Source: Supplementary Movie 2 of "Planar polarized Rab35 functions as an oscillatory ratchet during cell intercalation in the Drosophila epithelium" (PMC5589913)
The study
The authors film living early Drosophila embryos during germband extension, when epithelial cells intercalate and the tissue elongates. They test what the membrane-trafficking protein Rab35 does in this process.

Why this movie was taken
It shows an embryo injected with Rab35 dsRNA to knock Rab35 down. Left panel: greyscale live image of cell outlines (the marker is probably Resille:GFP, used in the matching figure; the movie legend does not name it). Anterior is left; dorsal is probably up (legend cut off). A blue line marks one tracked AP interface, the roughly vertical contact between anterior-posterior neighbours. Right panel: automated measurement of that interface's length (microns) against time (0-500 s). The blue trace is the length; the pale grey trace in the first frame appears to be the whole record. Blue shading marks periods that a step-detection algorithm scored as active length change, in either direction. Images were taken every 1 s; the legend says 9.5 min, but the plot covers about 500 s. No scale bar.

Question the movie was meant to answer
How does the length of a single AP interface behave over time when Rab35 is knocked down?

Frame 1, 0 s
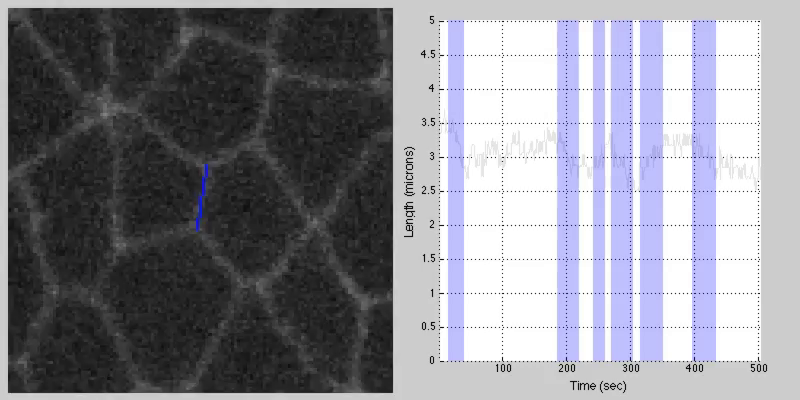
The germband epithelium is a single sheet of cells, and it lengthens the embryo by exchanging neighbours. Anterior-posterior neighbours shrink their shared AP interface until its two vertices meet, and a new contact then grows along the body axis. In other work, planar-polarised actomyosin pulls on AP interfaces, and shortening comes in pulses. Rab35 acts at tubular invaginations of the plasma membrane that direct rapid endocytosis (PMC10445802), and is thought to work as a ratchet, so that each pulse's shortening is kept. With Rab35 knocked down, this movie asks whether one interface can still move, and whether it can hold its gains.

At the start, the tracked interface is still a full contact, about 3.4 µm long, separating an anterior from a posterior cell between two distinct vertices. The membrane marker outlines an intact sheet. Several outlines converge on a vertex anterior and dorsal to the interface, and four meet at a vertex on the far side of the posterior cell, so some neighbours may already be rearranging, though one frame cannot show that.

The pale full record previews a contact that repeatedly shortens and re-lengthens, mostly between 2.6 and 3.4 µm, without collapsing. Contractile force therefore probably persists while ratcheting is weak. The marker shows neither myosin nor Rab35, and there is no control here.

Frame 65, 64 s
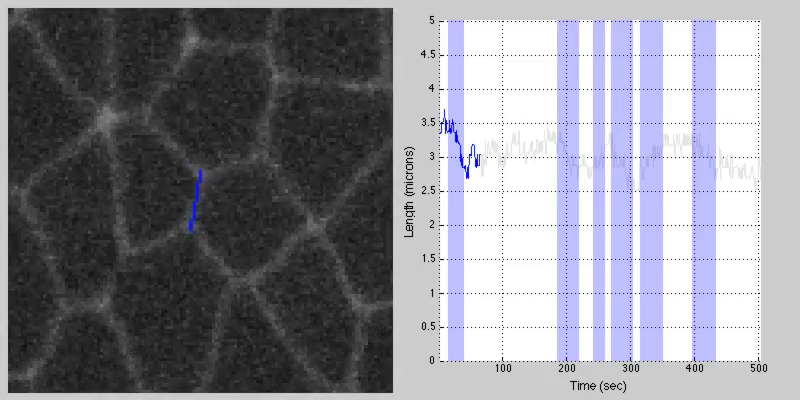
The AP interface goes through one fast contraction, springs back briefly, and then keeps most of what it gained. After about 20 s near 3.4-3.5 µm, it shortens to about 2.8-2.9 µm by 35-45 s, with a momentary minimum near 2.7 µm. The dorsal vertex does about two-thirds of this, moving roughly 0.35 µm inward while the ventral vertex moves about 0.15 µm. The contact then rises to about 3.2 µm near 50 s, but this lasts only several seconds before it falls back to about 2.9-3.0 µm.

The cells can therefore still generate a strong shortening pulse with Rab35 depleted, probably through actomyosin; the contraction is scored as active. The brief rebound could mean that too little membrane was removed during the pulse, letting the contact re-extend as tension dropped, or neighbouring cells may have pulled on it. It exceeds the jitter, although the algorithm did not score it as a step. The two cells remain neighbours, and at least 0.4 µm of net shortening remains for now, so this pulse is not yet lost.

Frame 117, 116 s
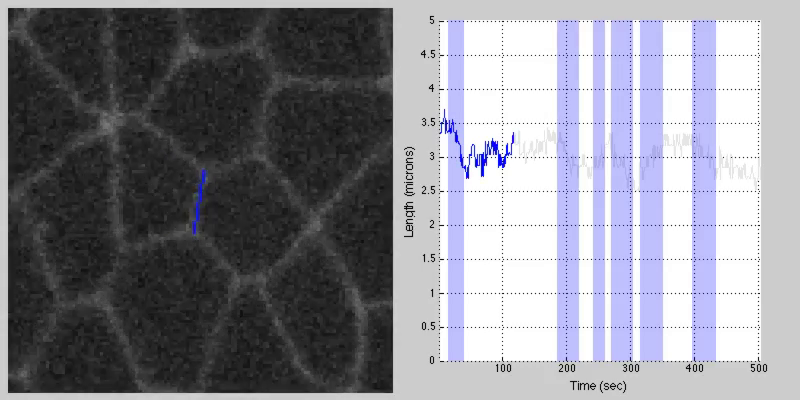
The AP interface makes no further progress after its first pulse: it wavers around 3.0-3.1 µm and drifts back toward its starting length. It dips to about 2.7 µm near 67 s, recovers to about 3.2 µm by 80-90 s, sags to about 2.9 µm near 100 s, then reaches roughly 3.3 µm at 116 s. These swings are only slightly larger than the measurement jitter, and none is scored as a step, so only the slow upward drift is reasonably secure. The last value could itself be a brief peak.

The 0.4 µm of net shortening noted earlier has therefore mostly eroded, without an abrupt spring-back. This fits a contact whose contractions are weak or brief and whose shortening is not locked in, as expected if membrane removal is reduced. However, normal interfaces also pause between pulses, so this stretch alone does not separate lost ratcheting from weak pulling. Both vertices stay distinct and the same cells remain neighbours, so there is no neighbour exchange here.

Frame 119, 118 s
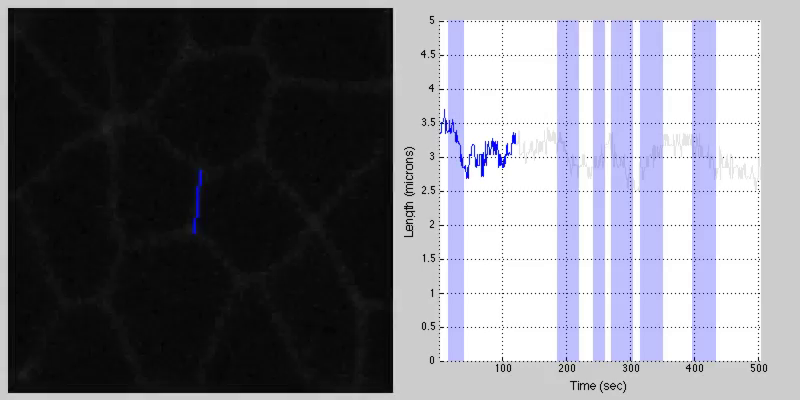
The AP interface does not measurably change over these two seconds. It stays near 3.3 µm, with both vertices distinct and the same cells as neighbours. The 116 s value was therefore not a single-frame spike, but two more seconds cannot show whether the contact has stably re-lengthened to near its starting length. In other work, contractile pulses and membrane uptake at these contacts play out over tens of seconds, so little net change is expected here, and this stretch says nothing new about whether ratcheting is lost.

The abrupt fading of every cell outline at 118 s is almost certainly a change in illumination or display, not membrane loss. The outlines and cell interiors darken together within one second while the cell pattern stays intact, far too fast and too uniform for endocytosis or marker turnover. Length readings from so dim a frame deserve less weight.

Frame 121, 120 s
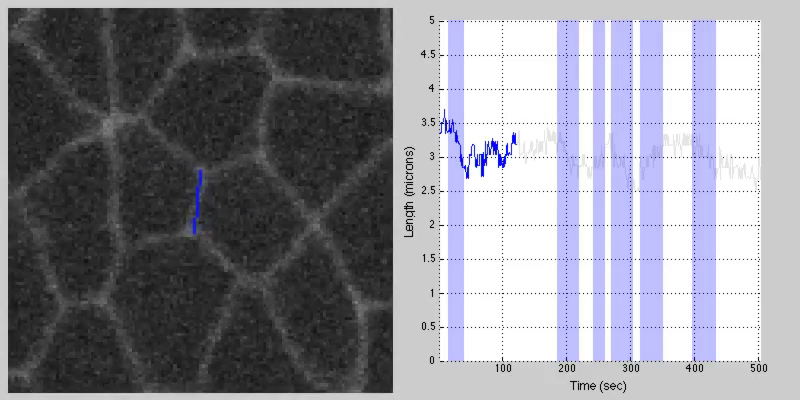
The AP interface holds near 3.2 µm over these two seconds, with both vertices distinct and the same anterior and posterior cells still in contact, so it shows neither a new contraction nor a neighbour exchange. Now that the outlines are clear again, the tracked contact can be seen still running between its dorsal and ventral vertices. This supports the recent partial re-lengthening as a real state of the contact, not a misreading of a dim frame, although the contact is still about 0.2-0.3 µm shorter than at the start. How long this will last, and whether weak ratcheting or simply a pause in pulling explains it, cannot be judged from so short a stretch.

The membrane marker regains its signal across the whole sheet within a second, on the same cell pattern. Cells could not remove and replace that much membrane protein so quickly, so this confirms that the fading at 118 s came from imaging or display.

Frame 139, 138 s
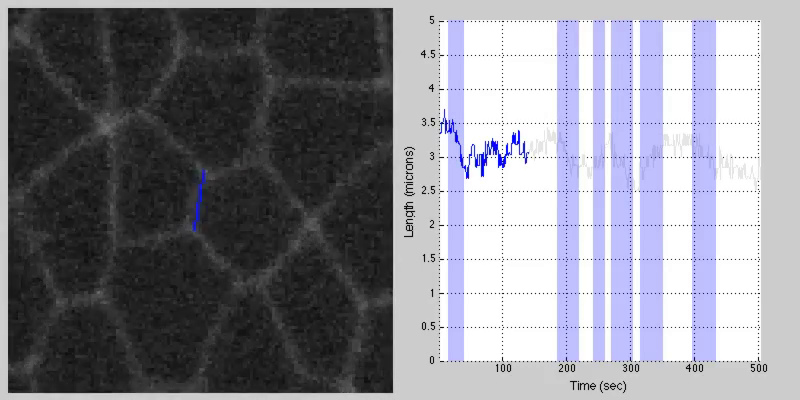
The AP interface gives back its recent lengthening, slipping from a brief 3.3-3.4 µm near 122-124 s to about 2.9-3.1 µm by the end. Both vertices stay distinct and the same anterior and posterior cells still touch, so no neighbour exchange is under way. The dorsal vertex holds almost still while the ventral end sits slightly closer to it, a shift of about 0.1 µm that is no larger than the jitter and is not scored as a step.

The visits to 3.3-3.4 µm therefore lasted only about 10 s in all, and roughly two-thirds of the first pulse's shortening is present again for now.

The contact is probably idling between pulses, with small, opposing pulls from neighbouring cells or weak actomyosin activity nudging its length around 3.1 µm. Slow sampling of normal tension could look the same, so this stretch neither supports nor weakens a ratchet defect.

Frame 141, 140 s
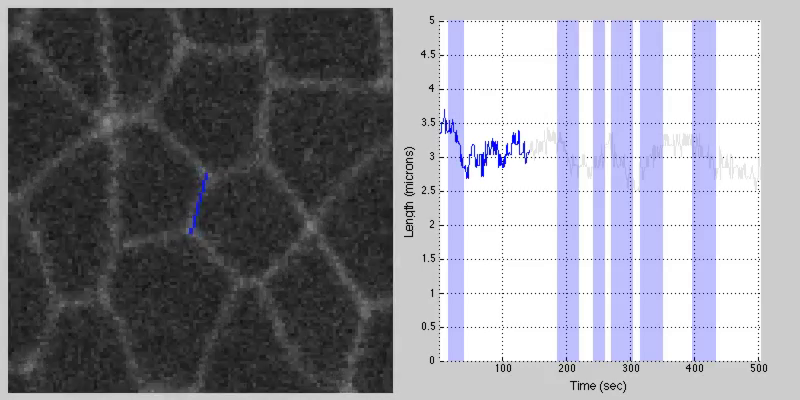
The AP interface stays at about 3.1 µm, with no new contraction, re-extension or neighbour exchange. Its dorsal and ventral vertices remain distinct, and the same anterior and posterior cells still share it. The contact tilts slightly as its two ends shift in opposite directions along the body axis, but each shift is about one image pixel and leaves the length unchanged, so it is more likely vertex-finding error than cells pulling.

The cell outlines were dim at 138 s and recovered across the whole sheet within a second, again too fast and uniform to be membrane turnover. The small ventral shift I described at 138 s should therefore be discounted, because it was read from a dim frame and does not persist.

The contact is probably still between contractile pulses. Two quiet seconds cannot show whether Rab35 loss has weakened its ability to hold shortening.

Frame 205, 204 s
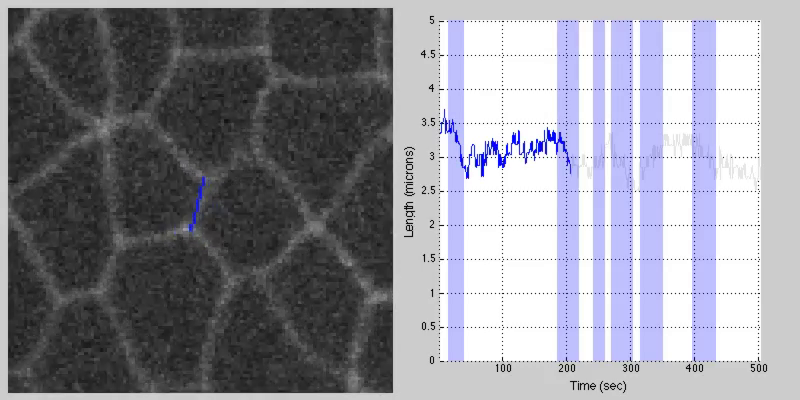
The AP interface makes its second clear contraction. It first re-lengthens slowly, from about 3.1 µm to a noisy 3.2-3.4 µm by 165-190 s, then drops to about 2.8-2.9 µm by 204 s. The dorsal vertex makes essentially all of this movement, about 0.3 µm inward, while the ventral vertex holds its place along the contact. In control embryos the two vertices of a shrinking contact also slide independently (PMC6037471), so one-sided movement is not itself a sign of Rab35 loss. The drop exceeds the jitter and lies inside a period scored as active, which has not yet ended.

The cells can therefore still shorten this contact by roughly 0.4 µm in about 15 s, probably through actomyosin, though myosin is not shown and neighbours could contribute. The slow re-lengthening had erased about two-thirds of the first pulse's gain, so the second pulse only returns the contact to about the earlier minimum. Repeated shortening without accumulation fits weak ratcheting, but whether this gain holds is not yet visible. The two vertices remain apart, with no neighbour exchange.

The tissue around the contact is not frozen. On the ventral side of the posterior cell, a short contact lying along the body axis has begun to lengthen, from about 1.0 to 1.3-1.4 µm.

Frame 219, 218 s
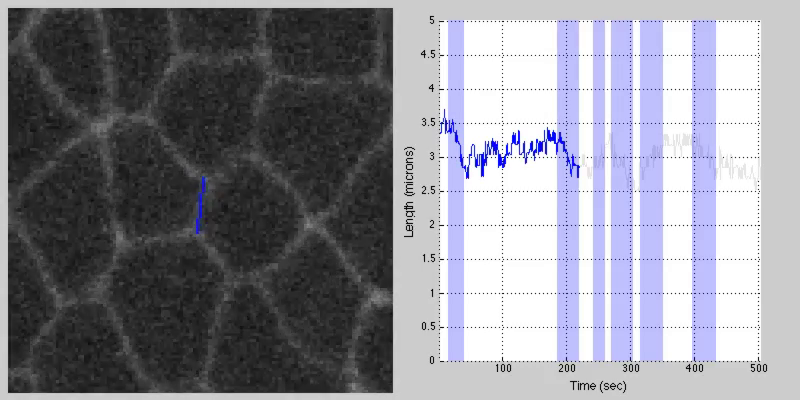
The second contraction has stopped: the AP interface stays short but shortens no further. Its length rises briefly to about 3.0 µm near 206-209 s, dips to about 2.7 µm near 214-216 s and ends near 2.85 µm, all close to the jitter, as the scored active period reaches its end. Most of the roughly 0.4 µm gained has therefore held for these 14 s, whereas the first pulse sprang back by about 0.3 µm within 10 s, if only for several seconds. Rebound is thus not automatic after Rab35 depletion; residual Rab35, other membrane uptake or continuing tension could hold the contact, and slow re-lengthening may still follow.

The ventral vertex shifts posteriorly by about 0.2 µm, at most 0.3 µm, in small steps, while the dorsal vertex barely moves, so the contact becomes more upright without shortening. This small movement could reflect unequal pulling by neighbouring cells, though vertex-finding error may account for much of it. The same cells still share the contact, with no neighbour exchange.

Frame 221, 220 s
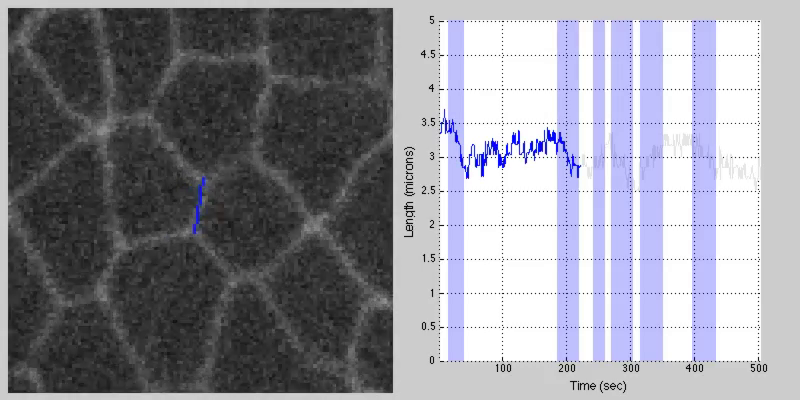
The AP interface stays short, at about 2.85-2.9 µm, with no further contraction and no spring-back as the scored active period ends. The second pulse's gain therefore outlasts the scored contraction by a moment, but two seconds is too short to tell a locked-in shortening from a contact still held under tension. The slow re-lengthening that followed the first pulse took over a minute.

The ventral vertex slips back anteriorly by about one image pixel while the dorsal vertex stays put, so the contact tilts slightly at unchanged length. This undoes part of the posterior shift I described at 218 s, so vertex-finding error is now a likelier cause of that shift than unequal pulling by neighbours. The same anterior and posterior cells still share the contact, with no neighbour exchange. The marker brightens slightly across the whole sheet, too uniformly and quickly to be membrane delivery.

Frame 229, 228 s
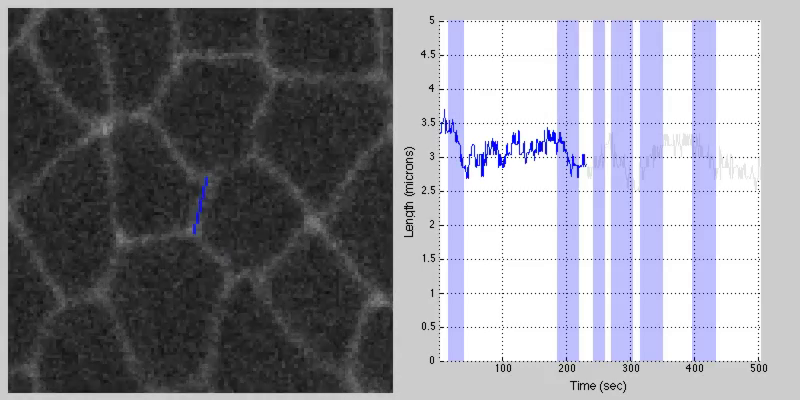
The AP interface rests at its shortened length, neither contracting further nor springing back. It stays near 2.9 µm through the first 8 s after the scored active period. Brief readings of about 3.0 µm at 223 and 225 s each reverse within a second or two, so they reflect vertex-finding jitter rather than re-extension. The one-pixel posterior shift of the dorsal end at 228 s is no more secure. The same anterior and posterior cells still share the contact, with no neighbour exchange.

The second pulse's shortening has now held for over 20 s since about 204 s, strengthening the point that fast rebound is not automatic after Rab35 depletion. Leftover membrane uptake, or cortical tension that has not yet relaxed, could be holding it; the membrane marker cannot distinguish these. The hold does not yet argue for intact ratcheting, because the contact is only back near the length reached after the first pulse, and that gain was lost slowly, over more than a minute.

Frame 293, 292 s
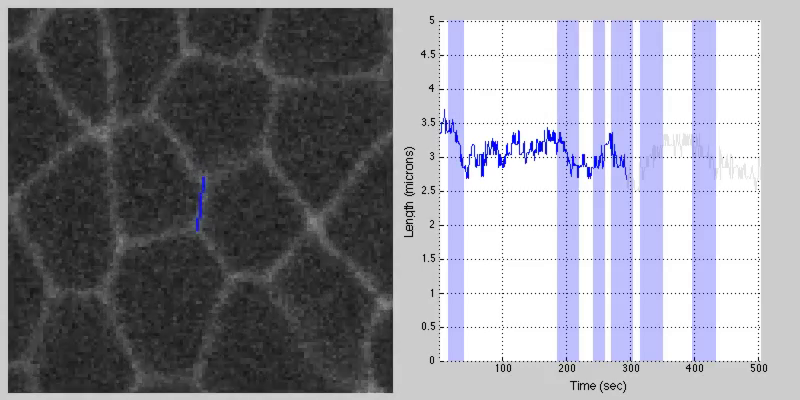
The AP interface loses its second shortening and then contracts again, still without exchanging neighbours. After dipping to about 2.7 µm near 231-236 s, it re-lengthens to about 3.3 µm by 266-270 s, mostly within a scored active period, then falls to about 2.85 µm by 278 s. It rebounds briefly to about 3.0 µm before dropping to about 2.6-2.7 µm by 292 s, inside the next active period, which is unfinished. The dorsal vertex makes most of the swing, about 0.4 µm away from and back toward a ventral vertex that moves by 0.1 µm or less.

The hold I noted at 228 s was therefore temporary, lasting roughly 35-45 s. Its loss makes continuing tension likelier than locked-in shortening. Depleted cells can probably still contract this contact, but do not keep the gain, as weak Rab35-dependent membrane uptake would predict. Pulling by dorsal neighbours could also lengthen it, and the membrane marker cannot tell these apart. The contact is now slightly below its earlier minima, by no more than the jitter as yet.

Nearby cells do remodel. The crowded vertex anterior and dorsal to the contact has opened into a short contact along the body axis, so the anterior cell probably now touches, over about 0.6-0.8 µm, a dorsal neighbour it met only at a point at the start.

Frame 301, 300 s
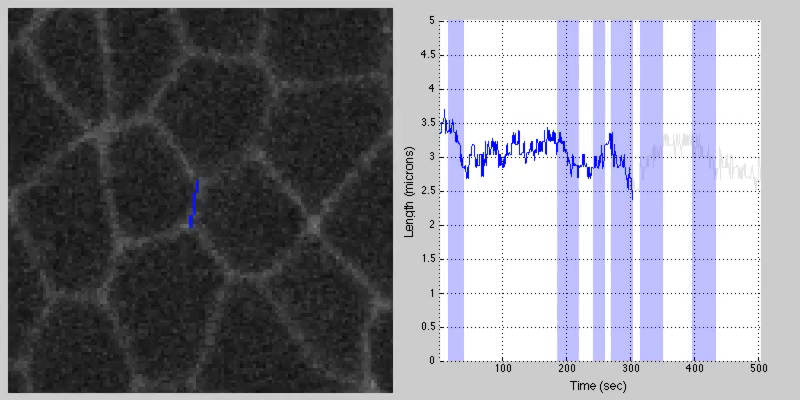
The third contraction takes the AP interface below its earlier minima. The contact stays at about 2.5-2.8 µm, averaging 2.65-2.7 µm, where the first two contractions bottomed out at about 2.85 µm for comparable stretches. The single deepest reading, about 2.4 µm at 300 s near the end of the scored active period, falls in a slightly dim frame in which both vertices jump inward together, so it is provisional. The sustained drop since 262-270 s is about 0.5 µm, well above the jitter.

The cells can therefore still shorten this contact substantially despite Rab35 depletion, probably through actomyosin, though neighbours may help. Both vertices also shift anteriorly by 0.1-0.2 µm in the last second. The whole field moves the same way, though less, so this is largely drift plus tracking error, not unequal pulling on the contact. The vertices stay apart, with no neighbour exchange. A deeper pulse shows that force remains; only its persistence can test the ratchet.

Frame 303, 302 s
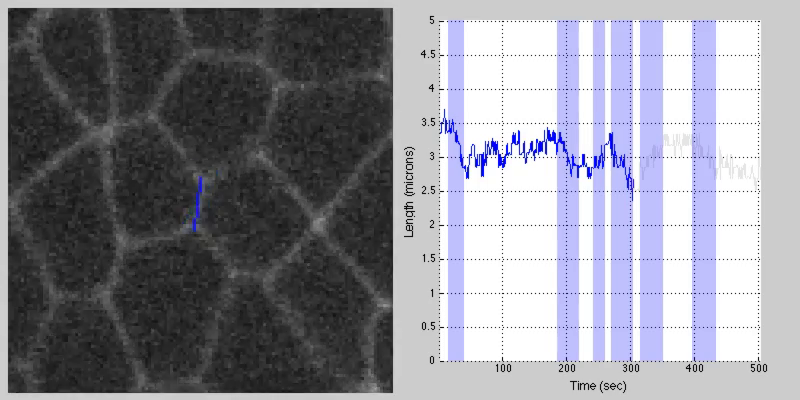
The AP interface stays in its contracted state but does not keep its deepest reading. It returns from about 2.4 µm at 300 s to about 2.6-2.7 µm by 301-302 s, as the scored active period closes. Both vertices move back outward by 0.2 µm or less within a second, so this is more likely the correction of a brief misreading than elastic recoil. The contact remains below the level held after the first two contractions, so the deep contraction itself is real.

Both vertices also step posteriorly by 0.1-0.2 µm while the surrounding cells shift the same way by a smaller amount, so part of this is drift of the tissue or sample, not unequal pulling on this contact. The same cells remain neighbours, and two seconds cannot show whether Rab35-depleted cells will hold this shortening.

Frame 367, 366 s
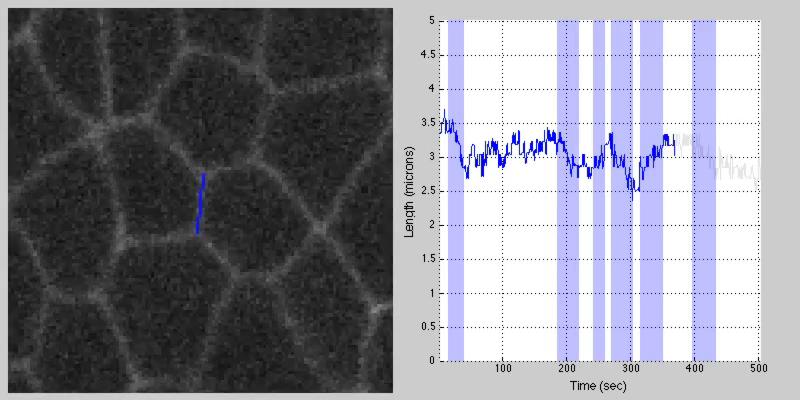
The AP interface loses its third and deepest shortening. It stays near 2.5-2.6 µm for about 10 s, jumps to about 2.8-2.9 µm near 313 s, then climbs more gradually to a noisy 3.2-3.3 µm by about 350 s and stays there to 366 s. This gain of about 0.7 µm falls mostly within the scored active period, so here the algorithm is marking re-lengthening. Both vertices move apart by about equal amounts, roughly 0.26 µm each, unlike the contractions, in which the dorsal vertex did most of the moving. The same cells remain neighbours.

The return to the pre-pulse length shows that even a strong contraction is not retained after Rab35 depletion. Tension probably eased while too little membrane had been taken up, leaving membrane available for the contact to re-extend. Outward pulling by neighbouring cells could do the same, and neither endocytosis nor myosin is visible. Without a control, the missing ratchet remains an inference.

Meanwhile the contact along the ventral side of the posterior cell has lengthened along the body axis to about 1.7 µm, from about 1.0 µm at the start, so failure to keep a length change is not shared by every contact nearby.

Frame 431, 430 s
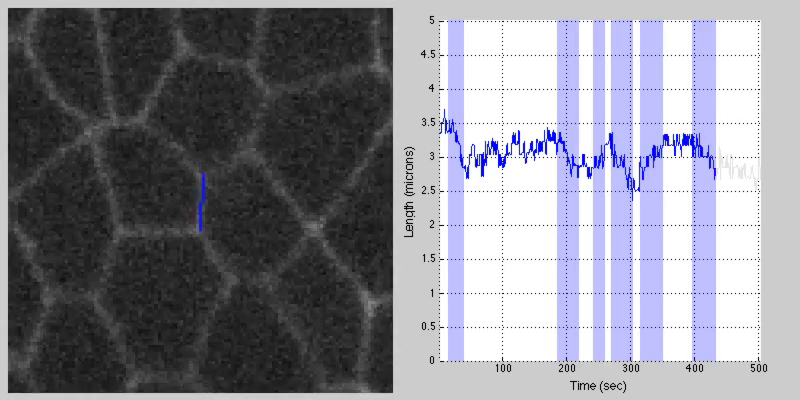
The AP interface rests at its re-extended length, then starts a fourth and shallower contraction. It holds at a noisy 3.2-3.3 µm until about 400 s, with no lasting movement at either vertex. It then shortens through about 3.0-3.1 µm near 410 s, and the latest readings scatter between about 2.7 and 3.0 µm. The decline lies inside the last scored active period, which is nearly over. The dorsal vertex moves inward by only about a pixel toward a steady ventral vertex, so the overall fall is more secure than the lowest reading.

The contact's roughly 45 s at the long length shows that the third contraction's gain was fully lost, not just briefly interrupted. The cells can probably still re-engage actomyosin there, but this pulse starts from near the pre-pulse length and has not passed the 2.5 µm minimum. Repeated restarts without accumulated shortening fit weak Rab35-dependent membrane removal, although weaker pulling or resisting neighbours could limit this pulse. The same cells remain neighbours, and whether this gain holds is not yet visible.

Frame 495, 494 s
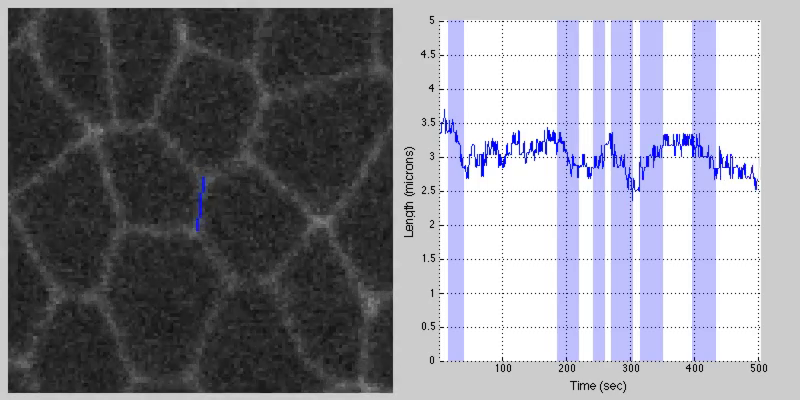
The AP interface keeps its fourth contraction and creeps shorter, rather than re-extending. After brief rises to about 3.1 µm near 436 s, it averages about 2.9 µm until 470 s, then slips to about 2.7 µm by the end, with no scored active period beyond 432 s. The last few readings, near 2.6 µm, are less secure than this slow decline. Over this minute the pair of vertices first shifts slightly dorsally, and the dorsal vertex then moves back toward the ventral one.

This shortened state has lasted about a minute, longer than the hold after the second contraction, so my 430 s emphasis on restarts without accumulation was too absolute. Residual Rab35 or other membrane uptake could be retaining the gain, or low, sustained actomyosin tension could be holding it. The recording ends too soon to tell.

Over about 500 s, the contact shortened from roughly 3.4-3.5 to 2.7 µm, having given up most of three earlier gains on the way, and the same cells remain neighbours. Contacts along the body axis fared differently: the one ventral to the posterior cell roughly doubled to about 2.0 µm, and the new one anterior and dorsal to the tracked contact is about 1 µm long. Force without reliable retention fits a weakened ratchet at this contact, but one interface without a control cannot establish it.

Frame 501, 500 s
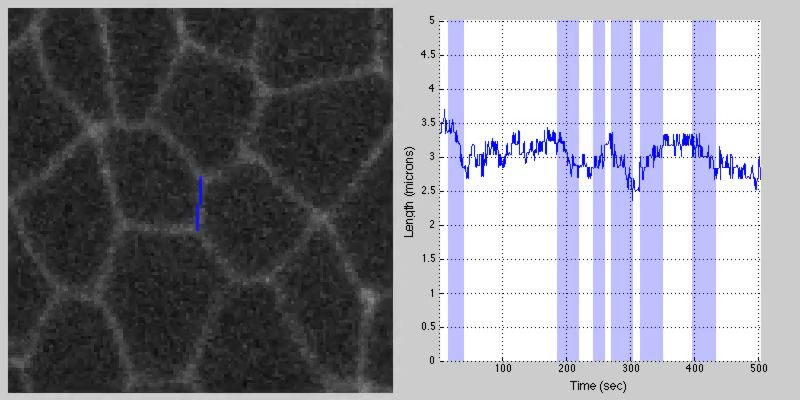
The AP interface neither contracts further nor durably re-extends in these last seconds. It stays in the shortened state left by its fourth contraction, with the same anterior and posterior cells still sharing it. The length reads about 3.0-3.1 µm at 497 s as both vertices step outward by about 0.2 µm, then returns to about 2.7 µm by 500 s. A swing that reverses within three seconds is more likely vertex-finding error than elastic recoil. The contact therefore ends at about 2.7-2.8 µm, a net shortening of roughly 0.6-0.7 µm.

The last gain persists to the end of the record, about 70 s in all, through either continuing tension or residual membrane uptake, so Rab35 depletion does not abolish retention here. The three earlier losses still fit unreliable ratcheting, but a control interface would be needed to attribute them to Rab35.

